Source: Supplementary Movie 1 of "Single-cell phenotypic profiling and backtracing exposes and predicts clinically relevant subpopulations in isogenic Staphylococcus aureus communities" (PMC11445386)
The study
The authors label bacteria with fluorescent probes, sort single cells by FACS onto agar or into liquid medium, follow growth, and relate each cell's fate to its fluorescence at sorting.

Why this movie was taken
It is the no-antibiotic condition for S. aureus Mu50, a vancomycin-intermediate strain. PI-negative (putatively live) cells were sorted singly, in a 96-well layout, onto Mueller-Hinton agar without vancomycin; Supplementary Movie 2 is the counterpart with 0.25x MIC vancomycin. A camera photographs the plate in a 37 °C box; this is ordinary colour photography, with no fluorescence shown. Green outlines and numbers and blue numbers are added by colony-tracking software; they are probably object contours, track IDs and size estimates, but the paper does not define them. False detections are possible. Images were taken every 5 min for 24 or 48 h; which applies here is not stated. No clock or scale bar; many frames are duplicates (about 276 distinct of 554). Single-well plate, internally about 119 x 82 mm; the view may be cropped.

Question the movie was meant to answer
When do colonies become detectable without vancomycin, and how does their size change over time?

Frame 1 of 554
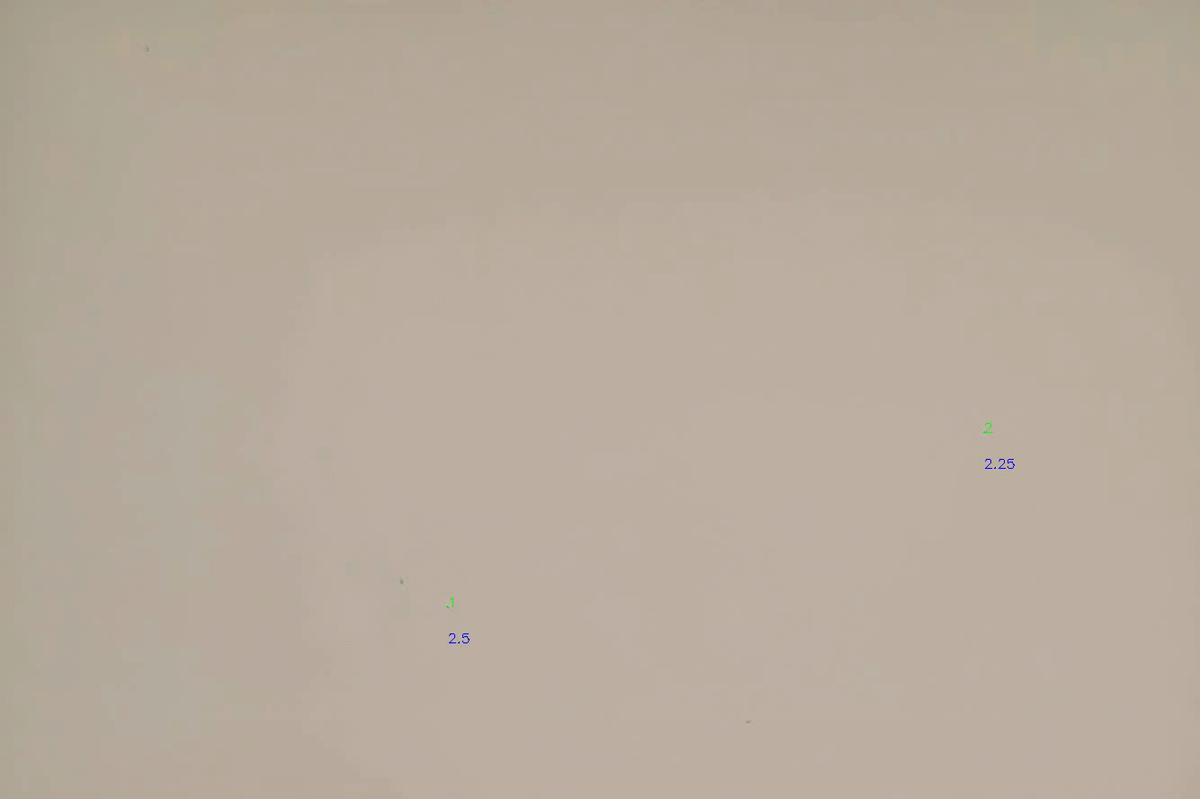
Single cells of *S. aureus* Mu50 should now be sitting on drug-free Mueller-Hinton agar, each about a micrometre across and far too small for this camera, so the agar looks bare and no 96-position array shows. Each deposited cell was sorted as PI-negative: its membrane kept the dye off its DNA, which suggests that it is alive but does not prove that it can divide.

A viable coccus must adapt to the agar, take up nutrients, build new peptidoglycan at its septum and split repeatedly. Its non-motile daughters stay together and pile into a colony. Visibility probably needs some 10^5 to 10^6 cells, or about 17 to 20 doublings, so detection time combines lag and division rate. In other work, Mu50's thickened wall traps vancomycin before it reaches its lipid II target at the septum, and making that wall is thought to slow growth. Without the drug, this plate gives the baseline for how many cells found colonies, when they appear and how they enlarge.

No growth is visible yet. The software already tracks two objects, sized 2.5 and 2.25, but a single cell could not have made a visible colony by the start, so they are probably specks or noise.

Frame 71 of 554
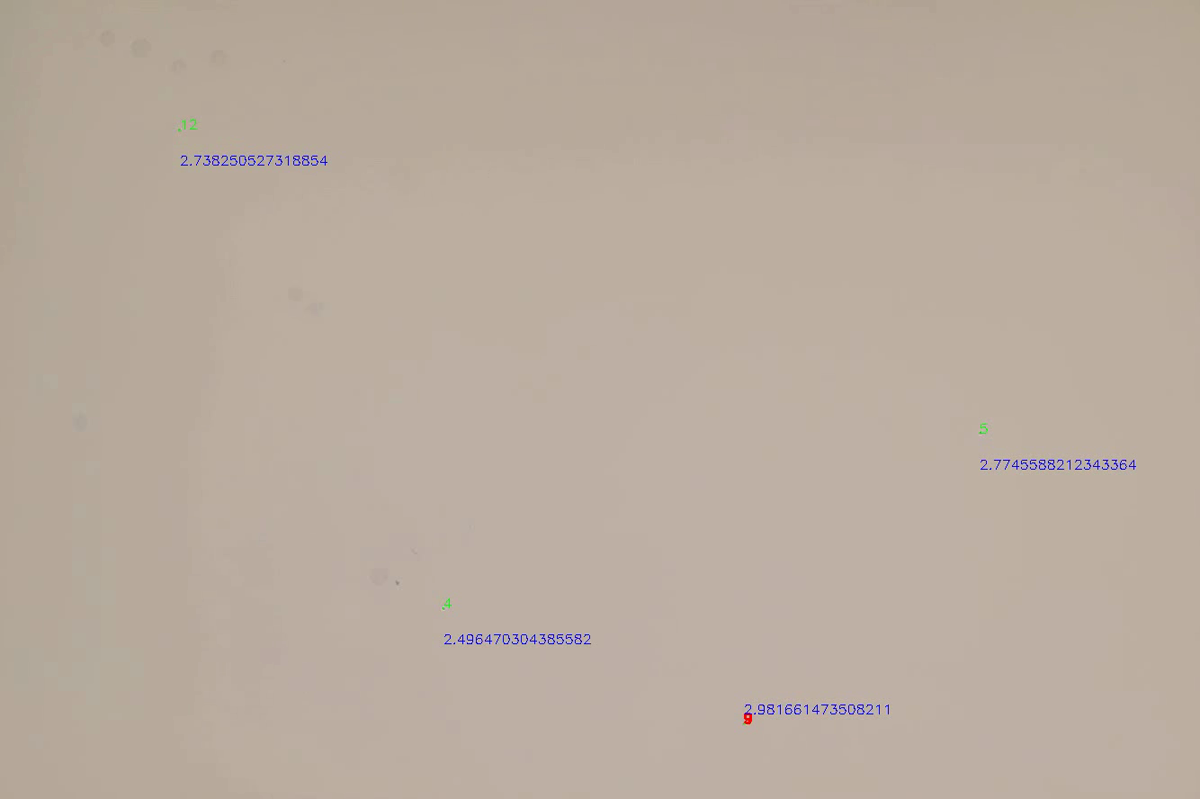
The Mu50 cells have still made nothing visible. They are probably in lag or their early divisions, rebuilding ribosomes and wall-synthesis capacity after sorting and adapting to the agar. If every frame is a new 5-min image, as the continual change from frame to frame suggests, nearly 6 h have passed. At the 37-min doubling time reported for Mu50 in rich broth (PMC4879404), that allows at most 9 or 10 divisions with no lag, or fewer than about a thousand cells per founder, still far below what this camera can detect.

The tracked objects support this. The first two rise to about 3.4 or 3.5, then fall back to 2.5 and 2.8, whereas a dividing population should keep enlarging. Track 9 lies on a speck present from the start. Track 12 is new but equally small, so it needs persistence and growth to count.

Faint, blurred discs, mostly toward one side of the plate, appeared early and spread slightly. They came too soon and too irregularly placed to be sorted colonies; warming condensation is a likelier guess.

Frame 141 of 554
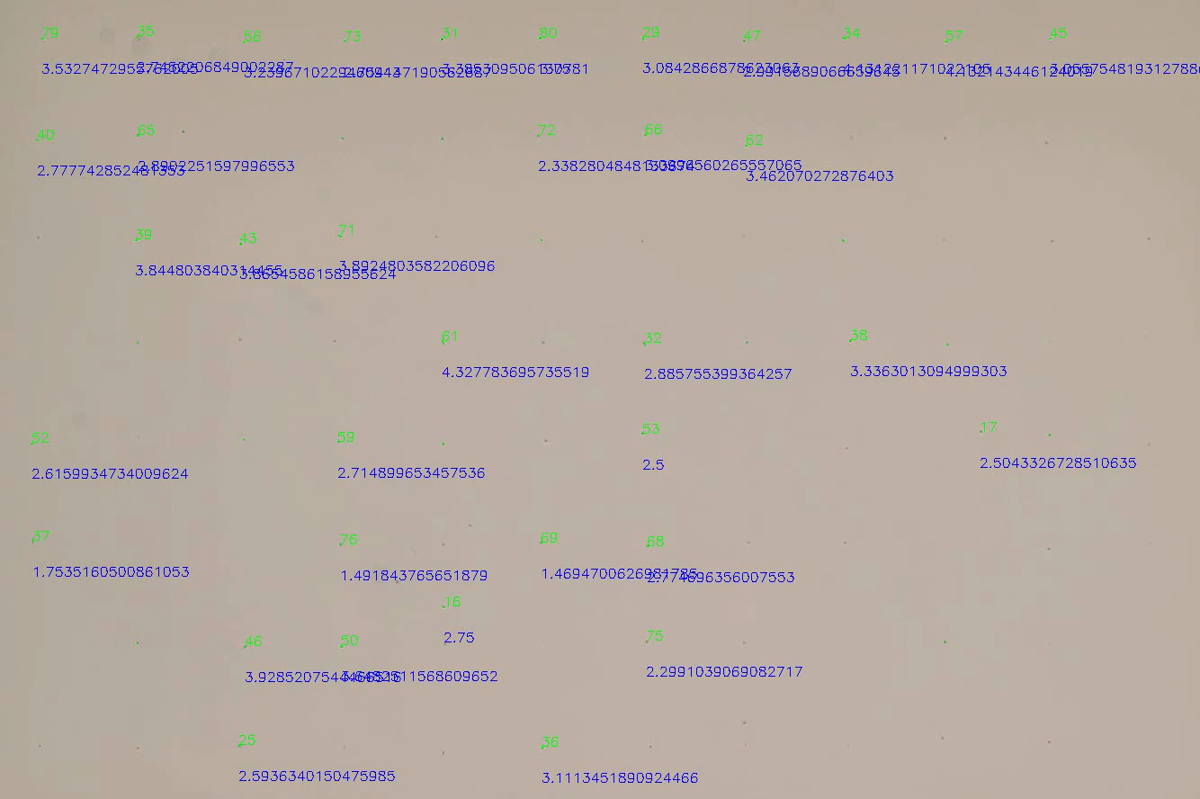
Many founder cells have now produced microcolonies, so those PI-negative Mu50 cells were able to divide. Between about frames 118 and 141, tiny spots emerge at regular intervals in rows and columns matching the sorting layout, until about 70 of the 96 positions show one, many still without a label. Their close timing suggests similar lag and division rates. The hidden growth was probably exponential, with repeated septal wall synthesis and splitting, until each clonal heap blocked or scattered enough light to cross the detection limit.

Regular position is better evidence than the software's size: new tracks read about 1.5 to 4.3, overlapping the earlier false ones. Tracks 16 and 17, at the sites of old 4 and 5, are off the array and stay near 2.5 to 2.75, so they are probably specks, as is the off-array spot where 12 was.

At 5 min per frame, emergence falls at about 10 to 12 h. That fits the biology: 17 to 20 doublings at the 37 min reported for Mu50 in broth (PMC4879404) would take 10.5 to 12 h, leaving room for only a short lag.

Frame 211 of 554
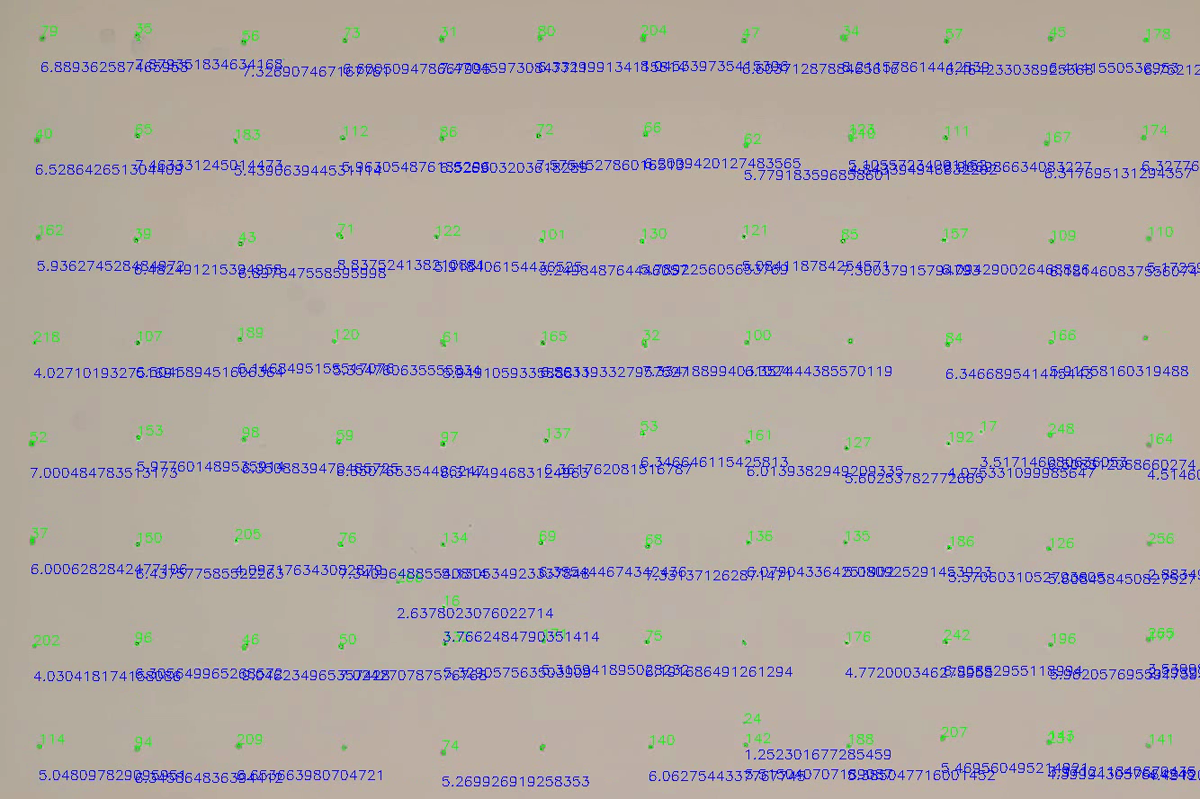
The Mu50 colonies have moved from first detection into steady expansion, and nearly every position of the 12-by-8 array now holds a dark spot, including several the software leaves unlabelled. Nearly all of these PI-negative founders could therefore divide, so a failure on the drug plate would be hard to blame on sorting damage.

New spots mostly filled in by about frame 164, and later change is mainly enlargement. Track 52 climbs steadily from 2.6 to 7.0, and track 84 from about 3.5 (frame 153) to 6.3. The non-motile daughters are probably pushing one another outward and upward, with growth beginning to favour the well-fed rim over the crowded centre.

Off-array specks 16 and 17 also rise, to about 3.8 and 3.5, mostly after frame 188, so roughly one unit of the colonies' gain may be contour or lighting drift. Most on-array sizes span about 4 to 8, which may reflect different lags or growth rates as well as measurement noise. Some IDs change at a fixed site (99 becomes 248), so position traces a clone better than ID.

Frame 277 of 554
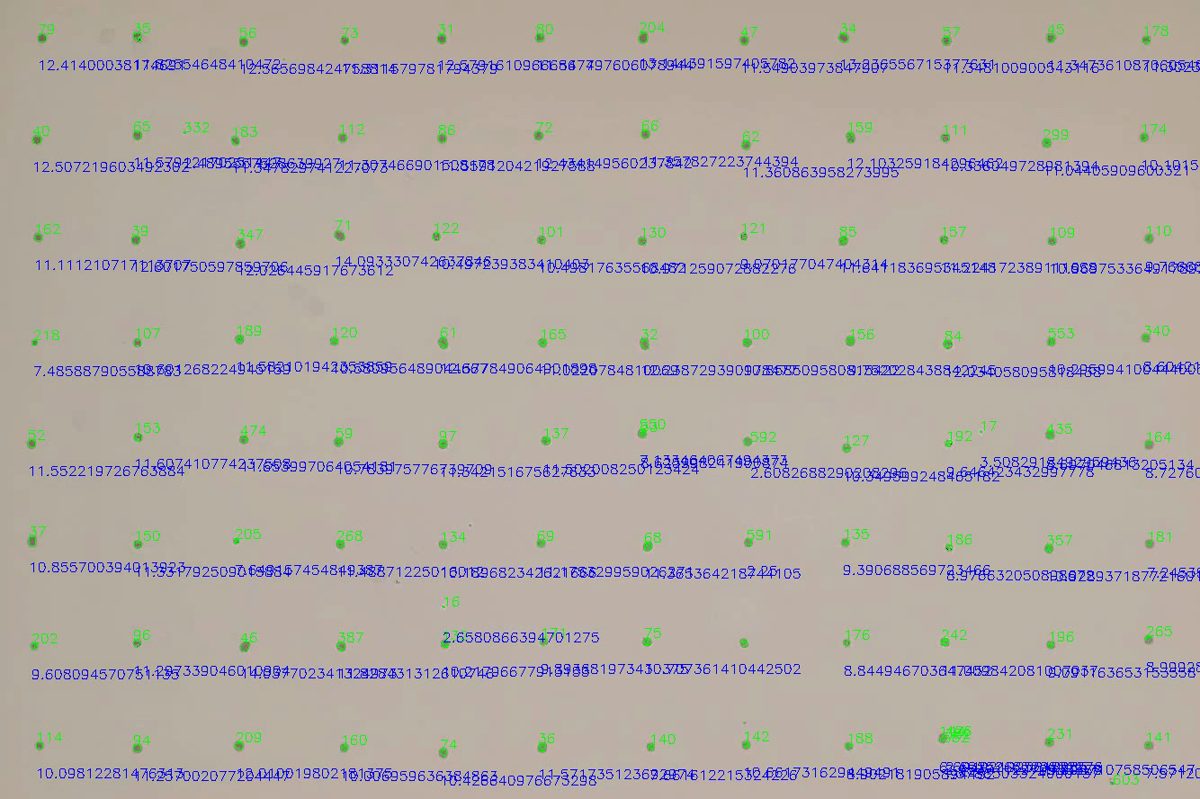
The Mu50 colonies are now widening at a nearly constant rate, as expected when most outward spread comes from a well-fed rim rather than from every cell. Track 79 climbs from 6.9 to 12.4 and track 127 from 5.6 to 10.4, with no sustained acceleration. If size is diameter-like, this suggests that nutrient or oxygen limits already slow the interior, which the camera cannot show.

The drift I suspected earlier does not explain this gain: off-array track 17 stays at 3.5 and track 16 falls to about 2.7.

Late and early clones often grow in parallel: track 202 (4.0 to 9.6) gains as much as track 71 (8.8 to 14.1). Much of the spread therefore probably reflects different lag or early division, though 218 and 186 gain only about 3.5. Several smaller colonies share one edge of the array, so local warmth, agar or optics may contribute.

Near one corner, beyond the array, two tiny touching spots appear at about frame 240 on agar that was bare before. They could be a late stray clone, a contaminant or debris. New IDs 591 and 592 read about 2.3 and 2.6 at established colonies, probably partial contours rather than shrinkage.

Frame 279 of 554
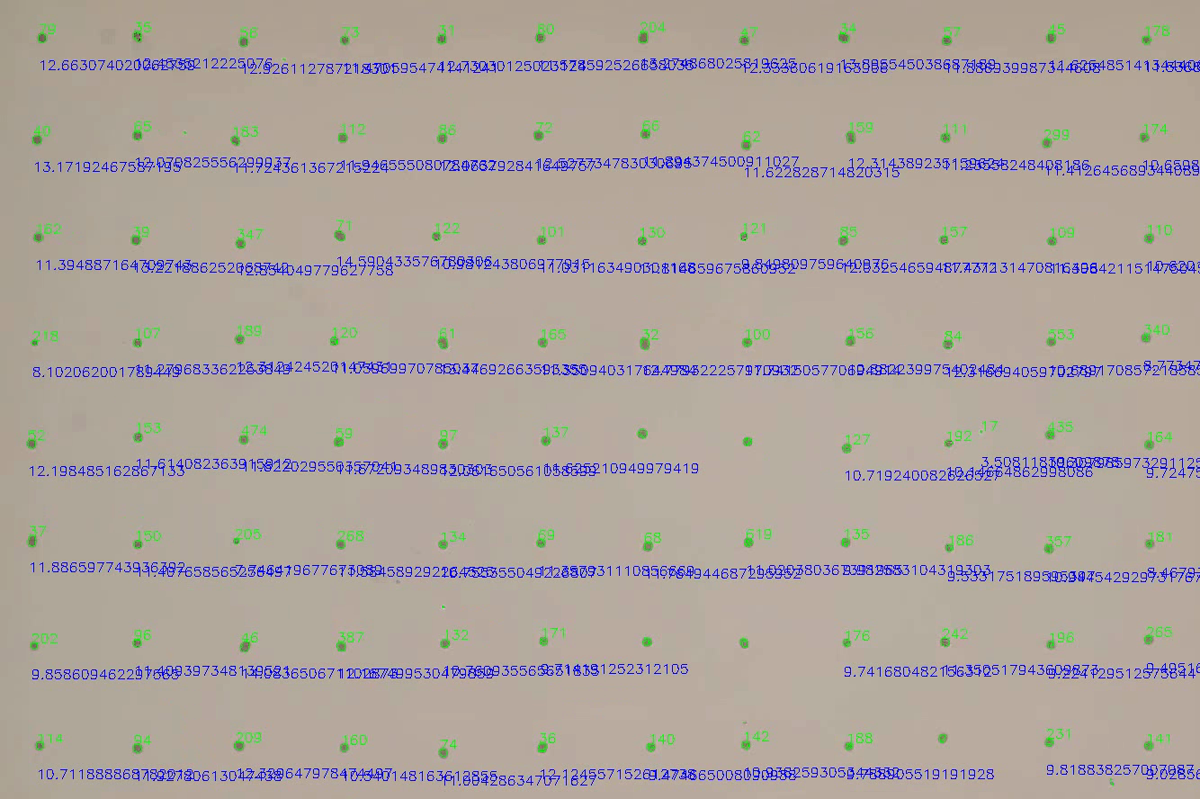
The Mu50 colonies cannot have grown much here: two 5-min images are about 10 min, less than one typical S. aureus doubling. Yet tracks 79 (12.4 to 12.7), 71 (14.1 to 14.6) and 127 (10.3 to 10.7) gain 0.25 to 0.5, and 218 gains 0.6, several times the earlier pace for some.

Most of this jump is probably optical. Between the two images after frame 277, the whole plate darkens by about 3% and shifts very slightly; mean outline width rises by nearly 5% in that single step and does not rise in the next image. Colonies of all sizes step together, as a change of light or contour would cause, whereas real rim growth would be gradual. The box may have been disturbed near the 24-h mark, but that is a guess. The burst in 218 is therefore no sign that late clones are catching up.

Track 591 has become 619, which reads 11.0 at the same colony, supporting a partial contour rather than shrinkage. Off-array 17 changes by only about 0.0001 per image, so sizes may be filtered or carried forward, making 17 a weak drift control.

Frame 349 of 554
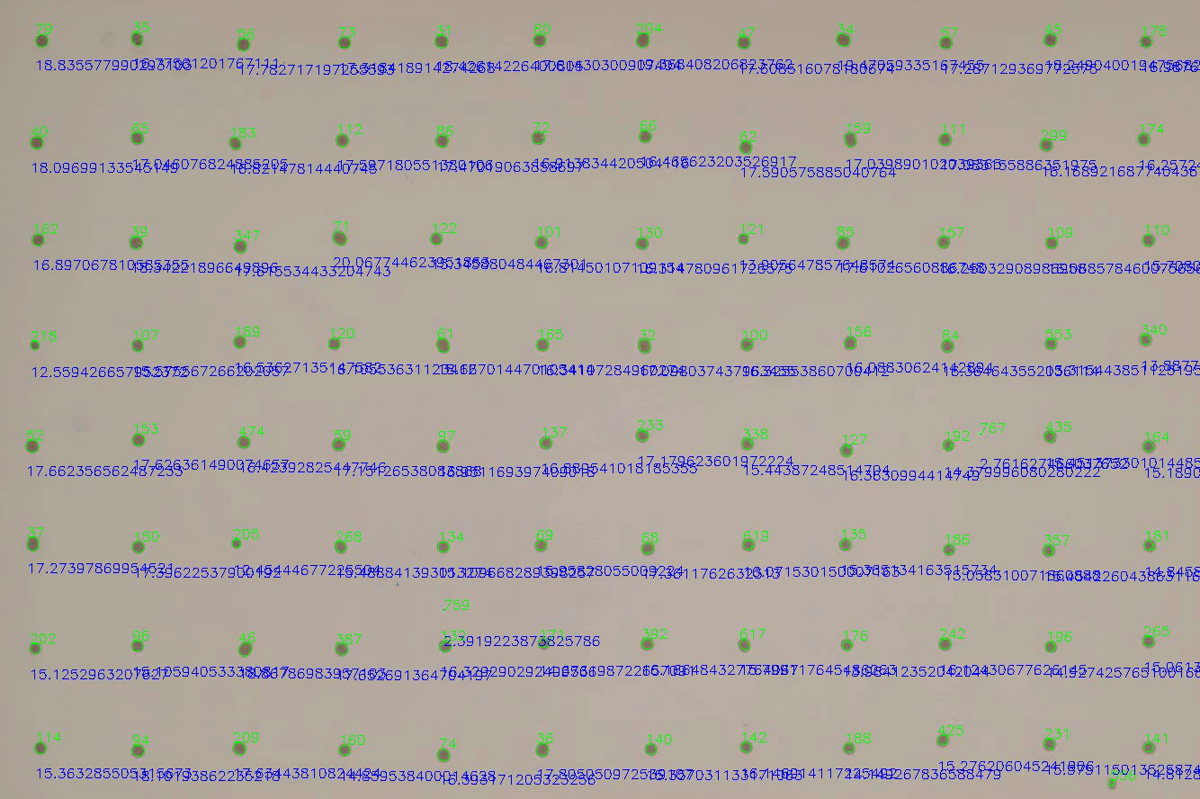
The Mu50 colonies still expand at a nearly constant rate, so dividing cells at the rim probably remain well supplied with nutrients and oxygen. Track 127 widens from 10.7 to 16.4 and track 71 from 14.6 to 20.1, without a sustained slowdown; mean width across all 96 rises by about a third. If size is diameter-like, 127's area has grown about 2.3-fold, or roughly 1.2 doublings (nearer 1.8 if it thickened in proportion). At 5 min per frame that took about 6 h, when cells all dividing at Mu50's broth rate would have doubled nine times, so the crowded interior probably contributes little. Colony centres also darken, as a thickening heap should.

The late clones are not catching up: 218 gains 4.5 and 205 gains 4.7, leaving them near 12.5. An early delay probably persists, with somewhat slower spread added.

All 96 positions now carry tracked colonies. Newly labelled 233 first read 12.7, so late labelling was not late growth. Off-array 759 stays near 2.5, while 17's site is now 767 at 2.8, both speck-like. The off-array corner spots behave differently: they fuse into one oval disc that roughly doubles in width, so they are probably a late stray clone or a contaminant rather than debris.

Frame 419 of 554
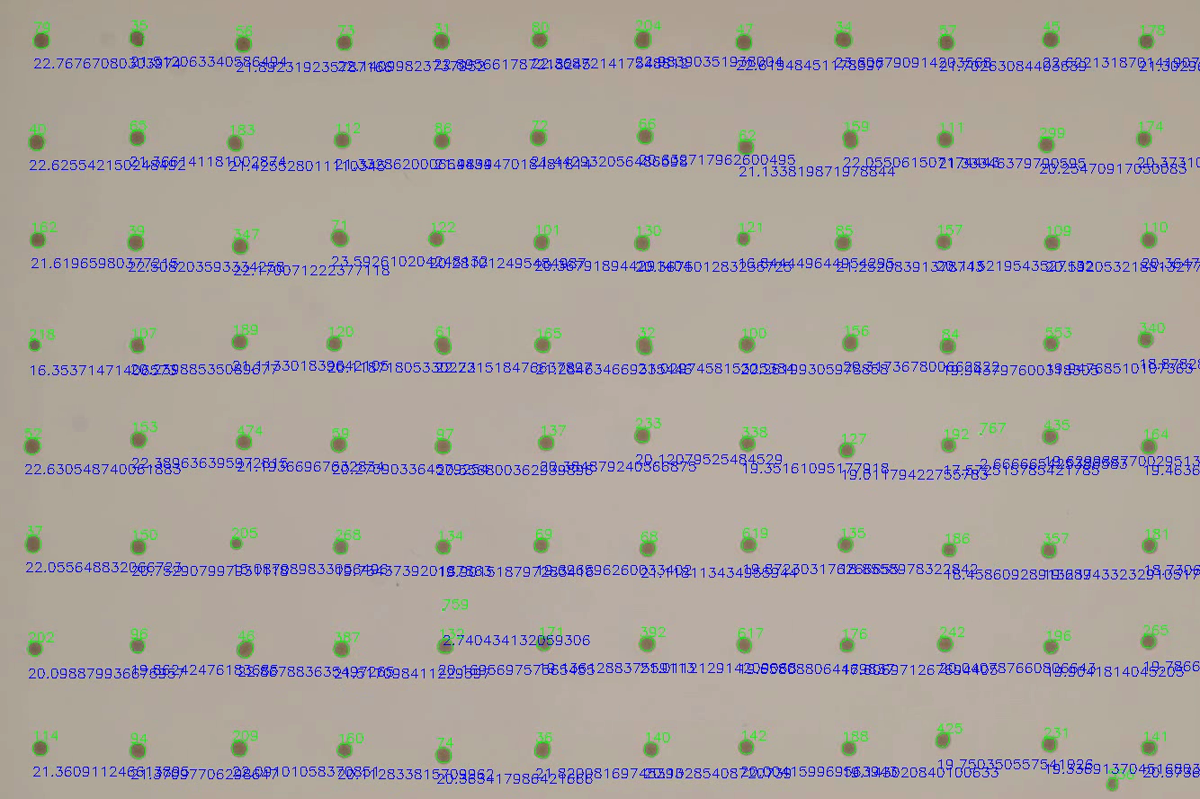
The Mu50 colonies are still enlarging, only slightly more slowly, so rim cells probably keep dividing while glucose and oxygen start to run short and acids such as acetate build up. Across all 96, mean width rises by about 22%, and the rate of widening is roughly a tenth lower than over the previous 70 frames. Track 127 (16.4 to 19.0) and track 71 (20.1 to 23.6) slow more than that, but the readings often rise in steps, so single tracks exaggerate the change.

Competition between clones is not evident here: edge and interior colonies widen by almost the same amount on average.

The colony centres now absorb relatively more short-wavelength light while their darkness at long wavelengths hardly changes. Thickening alone should darken both, so the cells are probably accumulating the carotenoid staphyloxanthin, which Mu50 is known to make (PMC8530407).

The late clones still do not catch up: 218 gains 3.8 and 205 only 2.6. Off-array 759 and 767 stay below 2.8, but the corner disc widens by nearly half, so it is growing and is almost certainly a colony.

